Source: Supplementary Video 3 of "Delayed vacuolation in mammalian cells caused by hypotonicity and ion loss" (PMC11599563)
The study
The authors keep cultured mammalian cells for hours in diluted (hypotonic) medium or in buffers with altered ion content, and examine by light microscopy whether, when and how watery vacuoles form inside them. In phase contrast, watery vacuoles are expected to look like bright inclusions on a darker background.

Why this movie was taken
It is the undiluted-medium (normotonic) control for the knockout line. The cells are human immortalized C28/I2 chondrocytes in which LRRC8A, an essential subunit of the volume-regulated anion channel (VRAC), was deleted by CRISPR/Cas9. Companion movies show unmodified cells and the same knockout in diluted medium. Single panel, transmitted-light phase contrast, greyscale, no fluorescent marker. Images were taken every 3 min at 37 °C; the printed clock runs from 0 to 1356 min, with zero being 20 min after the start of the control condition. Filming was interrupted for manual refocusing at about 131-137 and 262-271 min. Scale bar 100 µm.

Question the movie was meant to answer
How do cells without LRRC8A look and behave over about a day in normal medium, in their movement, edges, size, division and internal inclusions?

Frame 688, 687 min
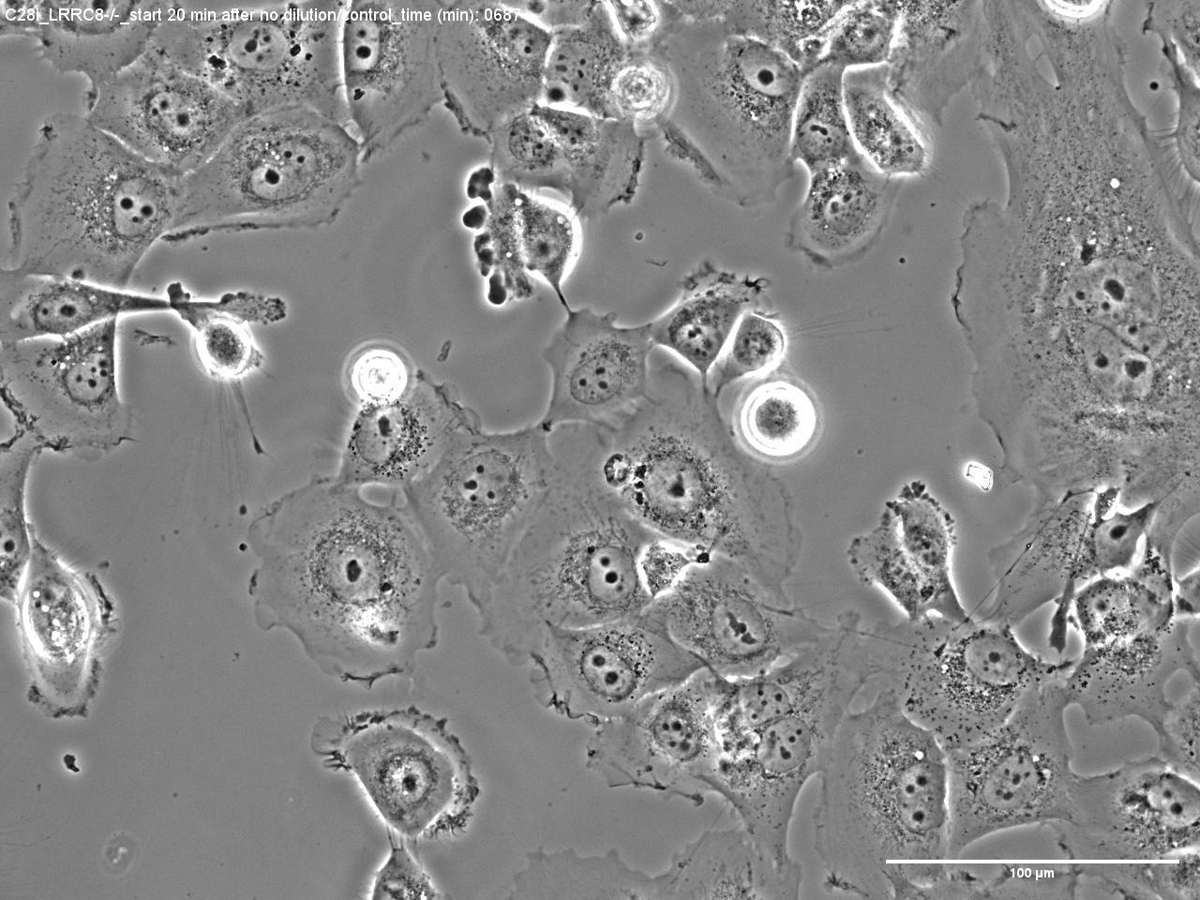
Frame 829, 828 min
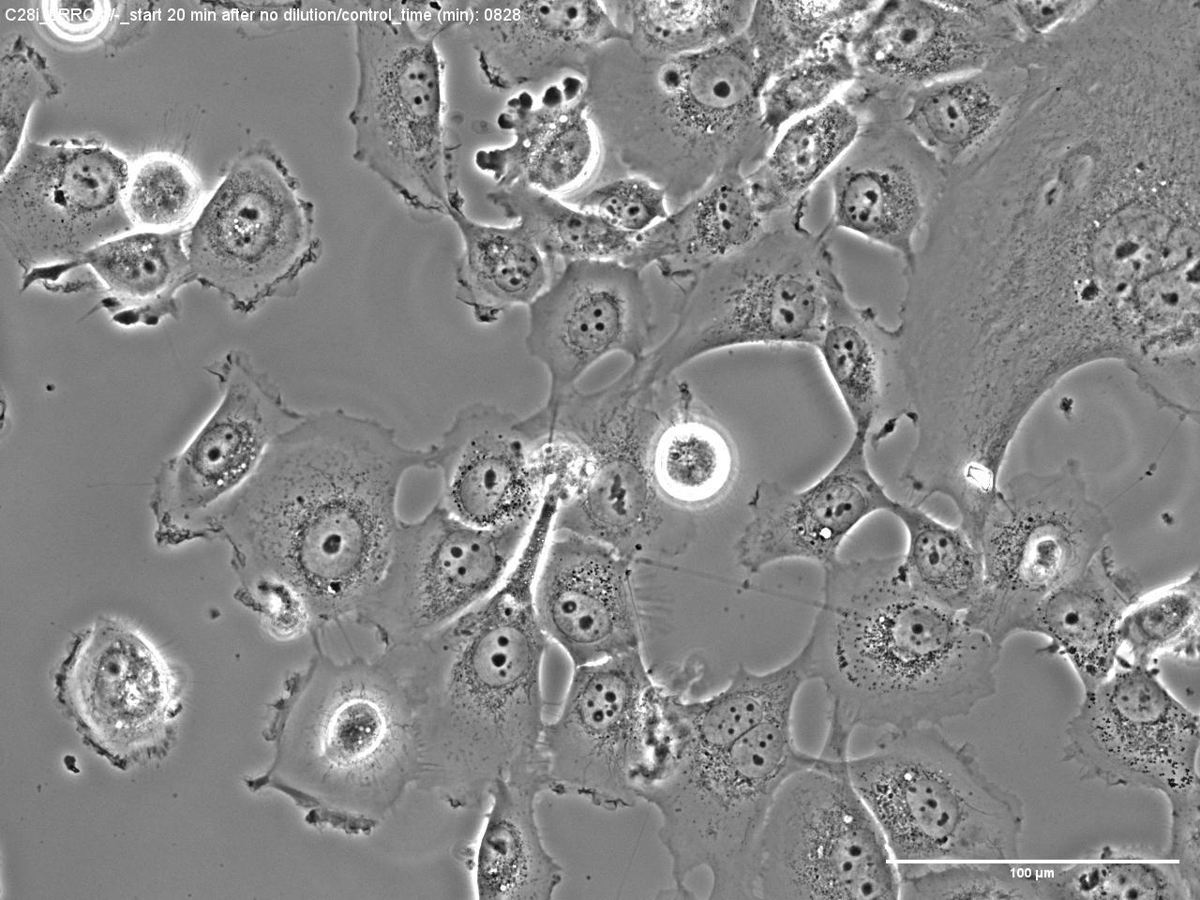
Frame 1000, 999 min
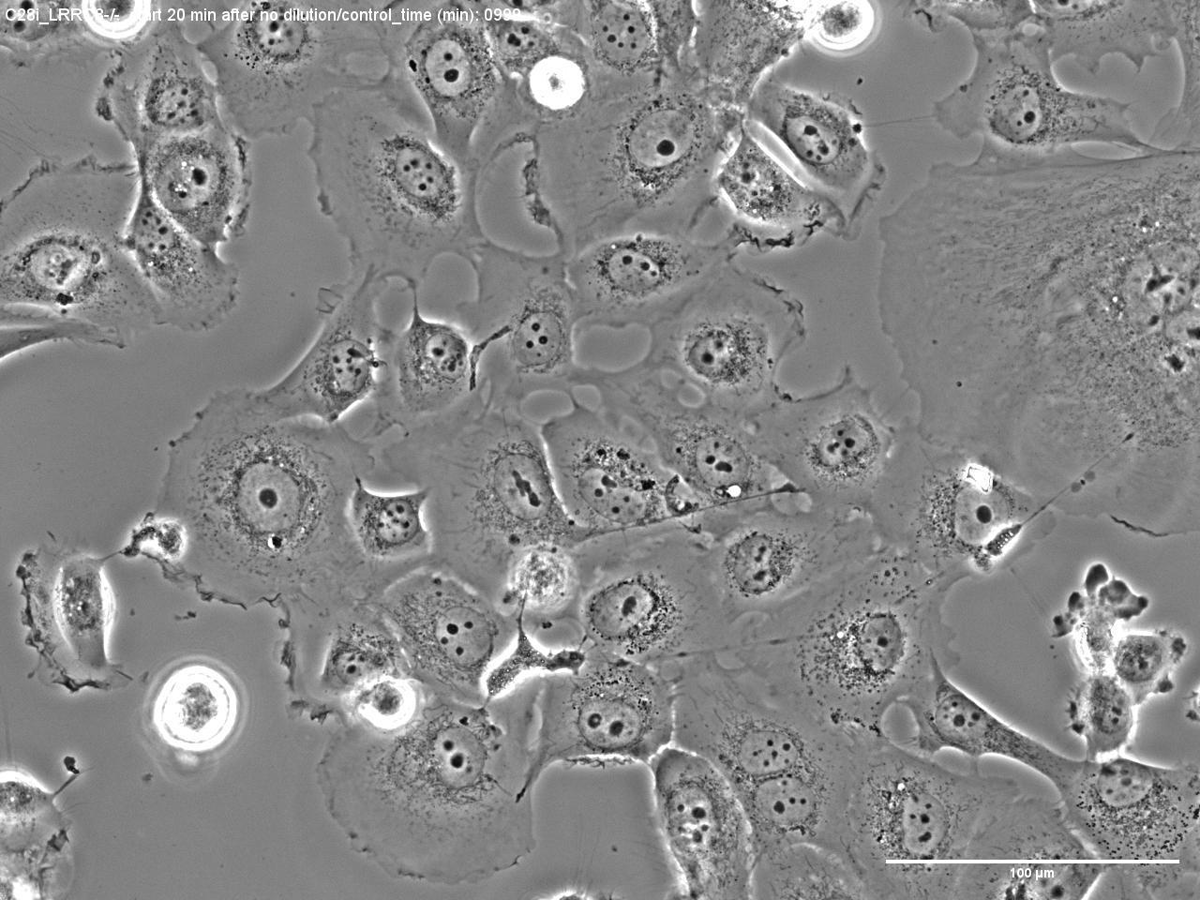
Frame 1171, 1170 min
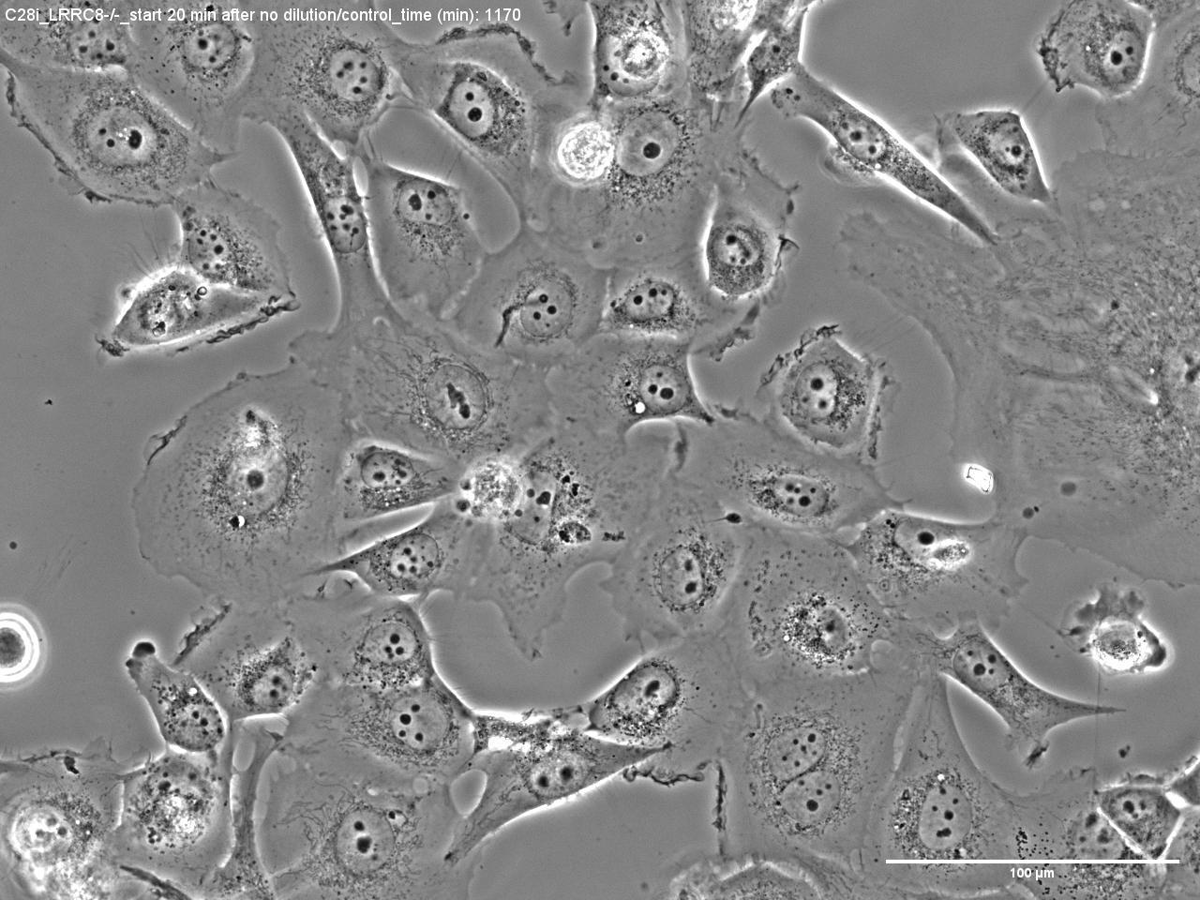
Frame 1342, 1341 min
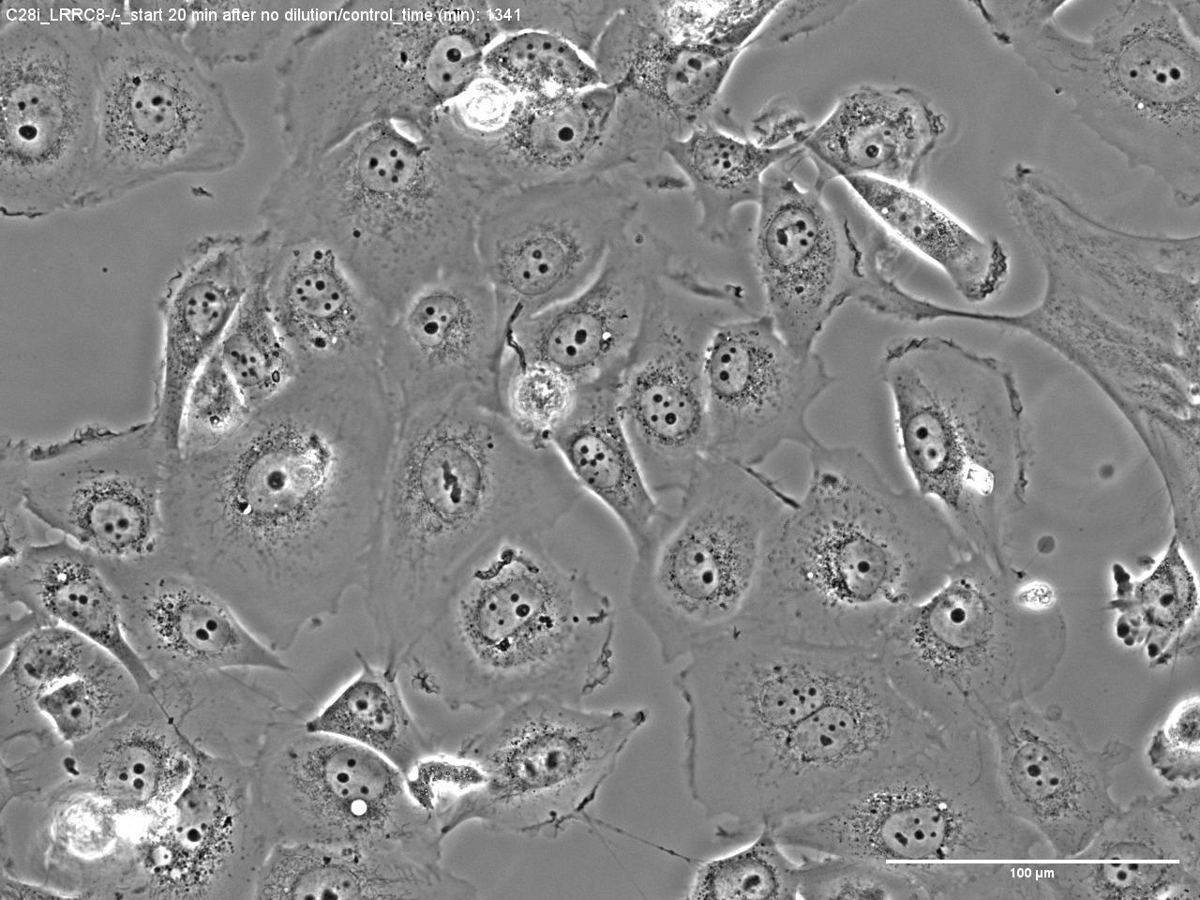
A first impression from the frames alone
A VRAC-deficient cell shrinks abruptly before probable death. Seen: the cell is a sphere from about 912 min with a dark centre, becomes much smaller and uniformly refractile between 972 and 984 min, then looks larger, irregular and mottled by 1084-1123 without cleaving. Established: apoptotic volume decrease is often attributed partly to VRAC-mediated chloride and osmolyte loss. Inference: if this is apoptosis, marked condensation can occur without LRRC8A, followed by a secondary-necrosis-like stage. One cell, with no volume or death marker.

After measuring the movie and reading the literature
A channel-less cell shrinks, then bursts
One cell (1 of 1 followed in full) of a cartilage line lacking a volume-regulating chloride channel rounded up, did not divide, shrank to about two thirds of its apparent diameter within 45 minutes, then swelled, ballooned and was left as a grainy corpse; why it shrank was not tested.

What cannot be tested here comes first: there is no death, DNA, membrane or volume marker, no check that this particular cell lacks LRRC8A, no matched parental death, and the second knockout movie was not available. Everything below concerns one cell in one movie.

A knockout cell in the upper centre of the field, earlier marked by thick dark ruffles and bright vacuoles, lost its visible nucleoli at about 894-904 min and became a sphere by 915 min. A neighbour that rounded at about 820 min to 27 µm divided within half an hour. The first cell did not divide. It sat as a 25-27 µm sphere for nearly an hour, contracted to 20 µm by 984 min and to 17 µm at 1017 min, and its dark centre filled with light.

A focus jump is unlikely, since the surrounding field shows no step in sharpness or brightness, although I did not calibrate that score. No fragments were seen leaving. From about 1060 min the cell swelled to 23 µm at 1089 min, formed lumps, and put out a clear balloon that enlarged and faded. A mottled corpse remained.

The reader's description holds, with one correction: uniform brightness comes nearer 1017-1026 min than 984 min. Condensation of a dying cell followed by a secondary-necrosis-like stage is the best reading. Death begun in mitosis is possible but no better than even: other cells in these movies stayed round for 45-50 min and still divided. Brightening alone is not specific either, because dividing cells brighten around cleavage. The halo diameter cannot be turned into a volume, because saturation hides the true edge.

For the channel, the film shows only that one cell of a knockout line condensed. The cause is untested. Nearest is work on the parental line in which channel blockers suppress early staurosporine-induced shrinkage; what is left as new is a late, spontaneous event in one knockout cell. Alternative anion conductances (abstract) and cytoskeletal squeezing have been proposed.

There is no replicate. A second corpse in this movie brightened without shrinking, though it was already round when it came into view. The one parental death viewed took a blebbing form. The paper uses these movies for vacuoles and its legend mentions only shrinkage and swelling with mitosis; I read the supplementary figures on this line as legends, not images. I score this as a clear single-cell record of a familiar kind of death: a prompt for a controlled experiment and no evidence about VRAC by itself.

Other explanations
1) Focus or stage shift: no step in field sharpness or background while the cell changes (uncalibrated score), neighbours crisp; 2%. 2) The sphere rises off the dish without losing volume: this could change the halo, but the edge contracts steadily and the halo fades instead of adding defocus rings; not excluded without z-stacks; about 8%. 3) Replacement or fragment shedding: not seen at 3-min spacing; under 2%. 4) Ordinary mitotic volume change, which the legend mentions: fits the initial sphere and part of the brightening, but the cell falls to 17 µm and never cleaves, unlike the two measured dividing cells; 3% for the shrinkage. 5) Interphase apoptosis: about 40%, and hard to separate from mitotic death because the round period is only slightly longer than in cells that divided. 6) Non-apoptotic death: not excluded. 7) Other chloride or potassium routes, or cytoskeletal squeezing, as the cause of shrinkage: compatible with the best explanation, untested.

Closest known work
Nearest opened: PMC8847443 (passages), same parental line C28/I2: staurosporine-induced apoptotic volume decrease, measured by Coulter counter, is suppressed by VSOR blockers (DIDS, NPPB, NFA, DCPIB). Same: shrinkage in dying chondrocytes of this line. Differs: drug-induced, early, population average, blockers and no knockout. It cites Planells-Cases 2015 (not opened) for reduced caspase-3 activity in LRRC8 knockouts. What is left as new: a single film of spontaneous late condensation and lysis in one knockout cell. Also opened by passages: PMC7644884, by the source paper's corresponding author, argues that many channels or cytoskeletal squeezing could drive apoptotic dehydration; theory. PMC7039630: chloride permeability rises in apoptosis without more surface LRRC8A; no knockout. PMC6600467: proliferation and migration do not need LRRC8A; no death result in the passages. Abstract only: PMC6628158, LRRC8A-independent VRAC currents via TTYH1/2; PMC5216131, apoptosis progressing to secondary necrosis via DFNA5. The search covered open-access titles and abstracts only.

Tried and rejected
An automated search for solid bright discs kept 24 tracks of at least 4 detections in the knockout movie and 1 in the parental movie (my earlier figure of 26 was a miscount; a first version gave no output). Those viewed include dead cells already present, clusters and rounding cells, most were not checked, and the parental field holds fewer cells, so no death rates are compared. A second knockout sphere (about 460-620 min) brightened at 484-508 min but stayed 19.2-21.3 µm and entered the field already round: not a replicate. A bottom-left knockout cell stayed round for about 45 min and divided. Two parental cells rounded for about 45-50 min and then divided or became two-lobed. The parental death at 424-529 min blebbed heavily. Video 4 could not be opened. Halo diameter as a direct measure of volume was rejected because of saturation.

